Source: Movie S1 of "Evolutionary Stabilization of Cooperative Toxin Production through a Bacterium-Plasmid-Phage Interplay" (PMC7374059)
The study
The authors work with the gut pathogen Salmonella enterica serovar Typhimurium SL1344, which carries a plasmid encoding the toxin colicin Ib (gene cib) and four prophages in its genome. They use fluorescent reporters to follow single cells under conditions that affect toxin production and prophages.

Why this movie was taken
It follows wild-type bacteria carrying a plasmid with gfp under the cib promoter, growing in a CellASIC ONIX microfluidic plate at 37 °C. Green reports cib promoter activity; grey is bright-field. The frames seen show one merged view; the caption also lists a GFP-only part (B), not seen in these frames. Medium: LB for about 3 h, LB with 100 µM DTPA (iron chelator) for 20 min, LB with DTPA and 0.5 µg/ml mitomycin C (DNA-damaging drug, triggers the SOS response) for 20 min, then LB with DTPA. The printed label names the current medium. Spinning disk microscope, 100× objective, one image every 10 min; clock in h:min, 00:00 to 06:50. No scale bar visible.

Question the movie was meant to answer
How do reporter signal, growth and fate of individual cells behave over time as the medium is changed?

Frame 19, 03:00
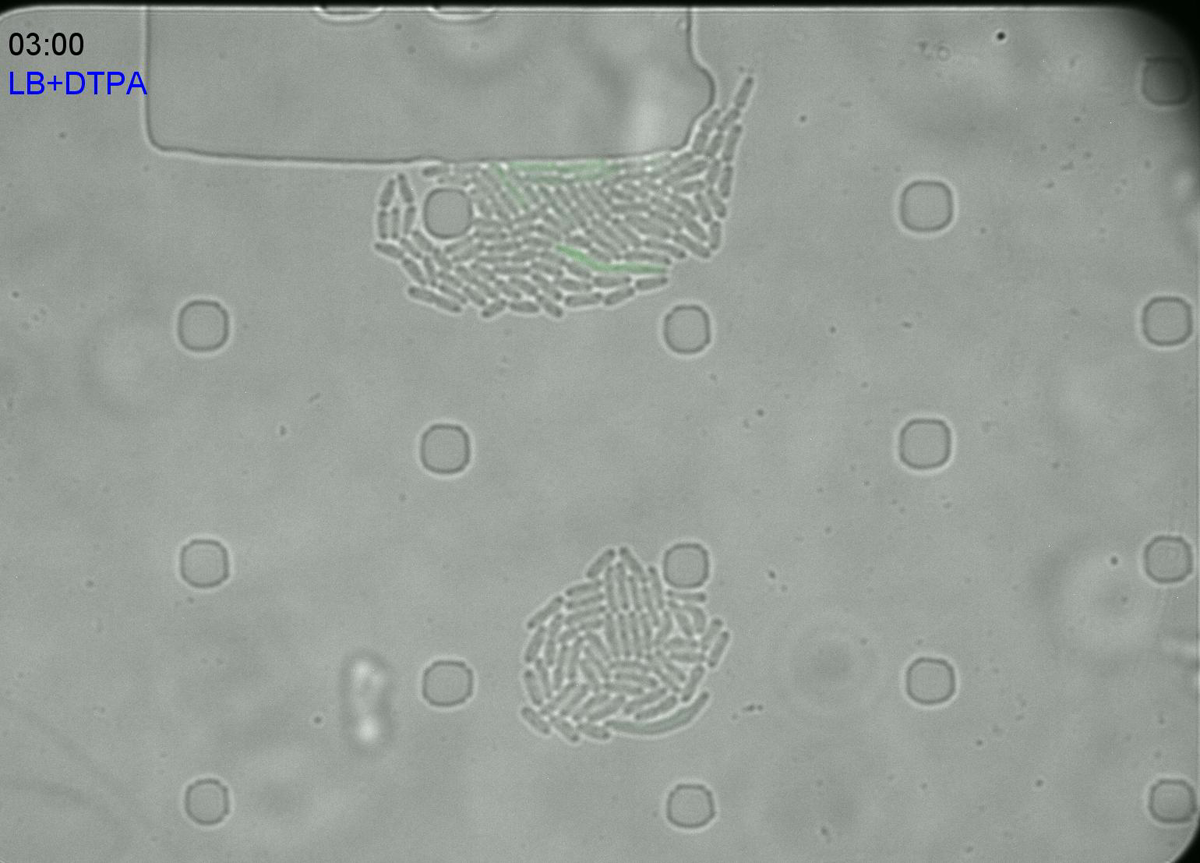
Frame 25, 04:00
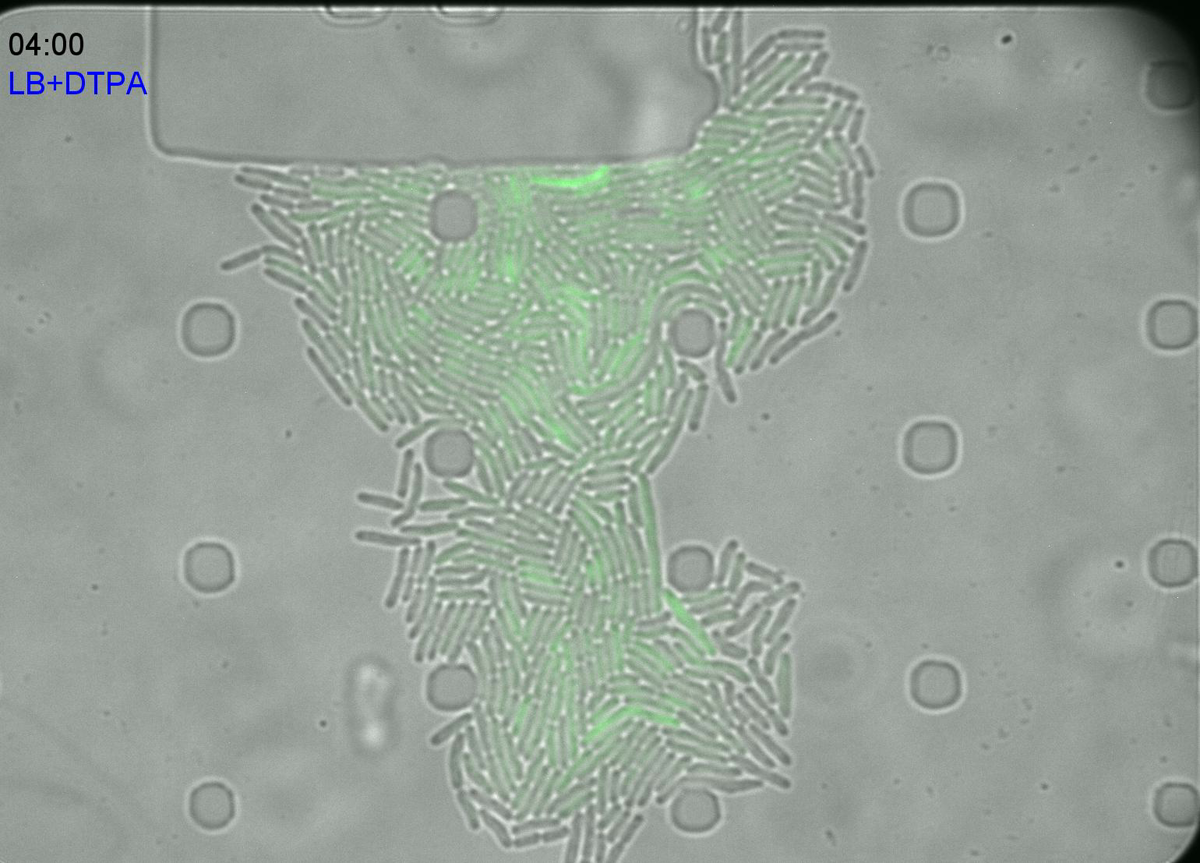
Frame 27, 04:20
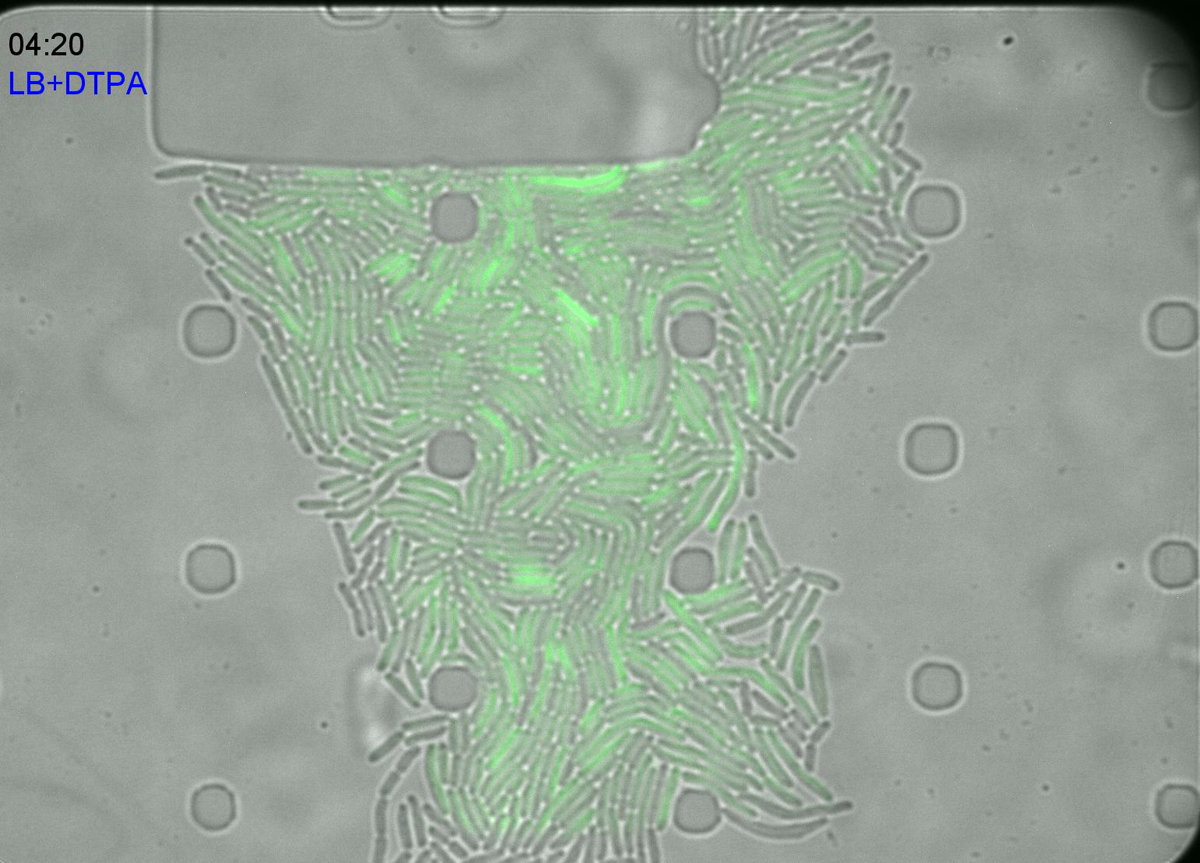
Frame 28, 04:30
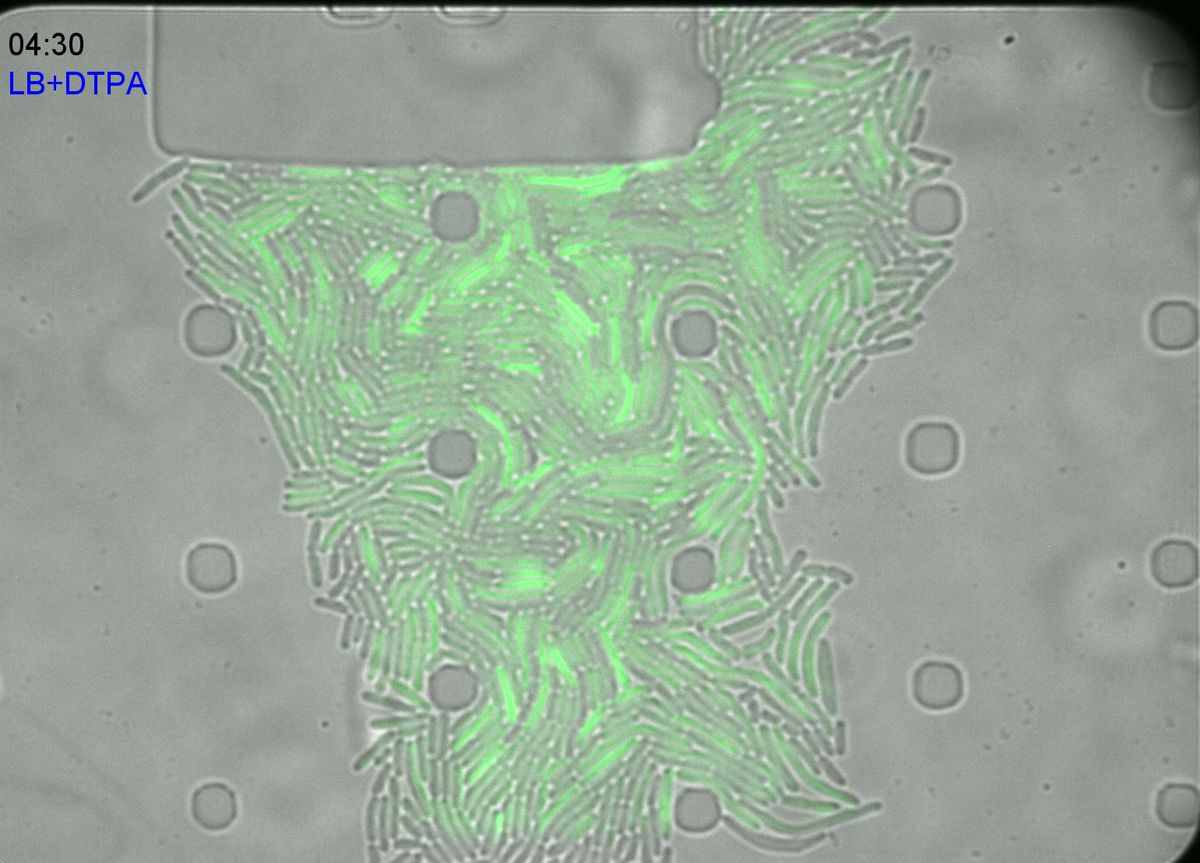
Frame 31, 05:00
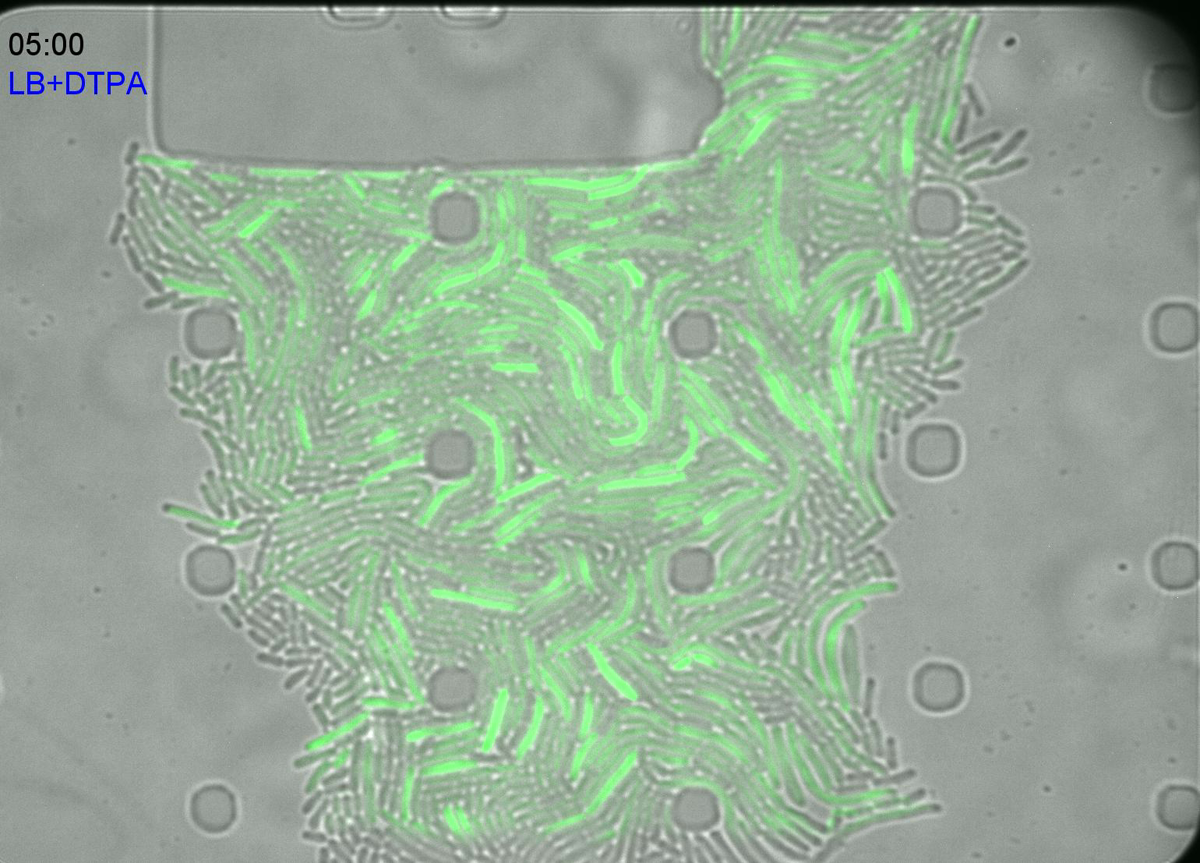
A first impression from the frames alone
A first wave of cib expressers appears around DTPA addition, then fades as the main wave rises. Seen: a few cells stand out at 03:30-03:40. The two in the lower colony were already rising at 03:10, before mitomycin C was labelled. By 04:00-04:20 most of these cells have dropped to about the level of their neighbours, or become hard to find, while the rest of the colony brightens. The later bright rods are mostly different cells. The two spontaneous filaments in LB also brightened, dimmed and did not clearly join the later response. Established: growth dilutes stable GFP, so a pulse that stops would roughly halve in one 30 min doubling. Inference: cells that fire early may express cib in one pulse and then be refractory to renewed SOS induction, through LexA resynthesis, repair genes already induced, or a prophage programme that shuts down host transcription. The bright cell against the wall is an apparent exception. The overall signal and background shift between frames, so relative brightness is the safer measure.

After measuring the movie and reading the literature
Early toxin-reporter cells: some stop, some fire again
Of six Salmonella cells seen making the toxin reporter before the DNA-damaging drug arrived, three then gained no more while their neighbours brightened, one levelled off, and two brightened with the rest, so early firing does not always leave a cell unresponsive.

A few Salmonella cells switch on the colicin Ib reporter before the colony does. In Movie S1 the bent pair and the cell by the post are visible at 03:10, ten minutes before mitomycin C is labelled, and stand out by 03:40. That much is right. The fade is only partly right.

The tests that matter come first. The claim needs cells lit before the drug. When I checked, three bright cells I had counted against it failed that condition or were near the noise floor. Six cells in three movies were lit by 03:10, one of them (S2 cell B) only weakly. Three then gain nothing or lose while neighbours rise: the bent pair (65 to 43), the lower LB filament (0-4 units until 04:30) and the Movie S3 filament (44 to 34, then 40). One, the post cell, levels off with its total still rising. Two rise: cell B in the prophage-free Movie S2, and the upper LB filament of S1. That filament is the most telling. It dims from 21 to 11.5 by 03:30 and then climbs to 53 by 04:20, above 90% of the pixels around it. If its identity holds across the 10 min steps, a cell that fired in plain LB fired again after the drug.

So a general refractory rule is not supported, while a stop in some lineages is seen. The S3 filament shows what a stop looks like: it grew 10-11% per frame, then dimmed 11-13% per frame, as stable GFP diluted with almost no new production would. The bent pair drops faster than dilution between 03:50 and 04:00, which I cannot explain fully; a frame dip of 10-20%, restacking or leakage are open. The lower filament sits at the colony edge, where cells are dim anyway. A large display change is excluded because other cells rise in the same frames. The prophage explanation is not properly tested: the prophage-free movie has no clearly pre-drug cell that fades.

The best reading is ordinary: spontaneous or DTPA-triggered onset, pulses of unequal length, dilution, and later re-induction in some cells. The causes are inferred. The paper's Table 1 already reports 1.8-2.9% expressers without inducer and about 66% with DTPA alone, and its Fig 2 stills begin at 5:50. The nearest opened work shows lineages switching colicin expression on and off (PMC5292716). What is left is a small, mixed set of cib lineages followed through a second induction. Six cells cannot settle whether some become refractory; raw GFP tracking of many pre-drug expressers with a second SOS reporter could.

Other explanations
1) Refractory after a first pulse (LexA resynthesis, repair genes already induced). For: 3 of 6 pre-drug cells stop gaining. Against: 1 clear re-firing filament, 1 weak riser, 1 plateau with rising total. As a rule for all early cells about 3%; in a subset about 20%.
2) Prophage shut-off. Not tested properly: the prophage-free movie has no clearly pre-drug cell that fades; pair A there, lit around the drug, still peaks and falls (74 to 53), so fading itself does not need prophage (1 pair). About 5%.
3) Frame-wide display change. Against: wall cell, colony sum and S3 neighbours rise in the same frames. About 3% as whole cause; may add 10-20% at frame 25.
4) Position: the lower LB filament lies at the colony edge, where cells are dim generally; this could explain its silence without refractoriness.
5) Leakage or lysis of the bent pair: faster than dilution, but rods are still seen. About 5%.
6) Photobleaching: cannot be separated.

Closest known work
Nearest: PMC5292716 (opened). Time-lapse of E. coli carrying colicins A, E2 or E7: individual cells and lineages gain and lose colicin expression. Same: transient expression. Differs: group A colicins in E. coli. Left as new here: only a few cib lineages in Salmonella followed through a later inducing dose, with mixed outcomes.
PMC4675545 (opened): same Pcib gfp reporter; small uninduced GFP+ fraction, possibly spontaneous SOS; no tracking.
PMC8072944 (opened): recA-dependent spontaneous SOS-ON Salmonella cells; no cib tracking in passages read.
PMC4353708 (opened): heterogeneous timing of colicin E2 expression under mitomycin C.
PMC2994835 (abstract only): heterogeneous LexA-regulated genes. Friedman 2005 on SOS pulses is a recalled lead, not openable.

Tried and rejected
Withdrawn: using the S1 wall cell and S3 post cell as counter-examples to a pre-drug pulse, and S2 pair A as a prophage-free repeat of a pre-drug fade.
Cohort optical flow: rank correlations from 03:40 to 04:20 stay positive (0.18 S1, 0.22 S2, 0.63 S3), 36-50% of the top 5% stay in the top fifth. But the S1 correlation from 03:30 falls to 0.08, the cohort starts after the drug, and tracking loses cells, so this does not test the pre-drug claim. In S3 the flow used GFP itself.
Rejected traces: S3 filament frame 24 first trace (L 210 against 245) and S1 upper lower-edge group at frame 25. From frame 24 the S3 filament was measured on its central part only. The upper LB filament is followed by position at 10 min steps, so a swap with a neighbour is possible. GFP-only part of Movie S1 was not available. Not possible here: DTPA-alone movie, second SOS reporter, raw GFP production rates.

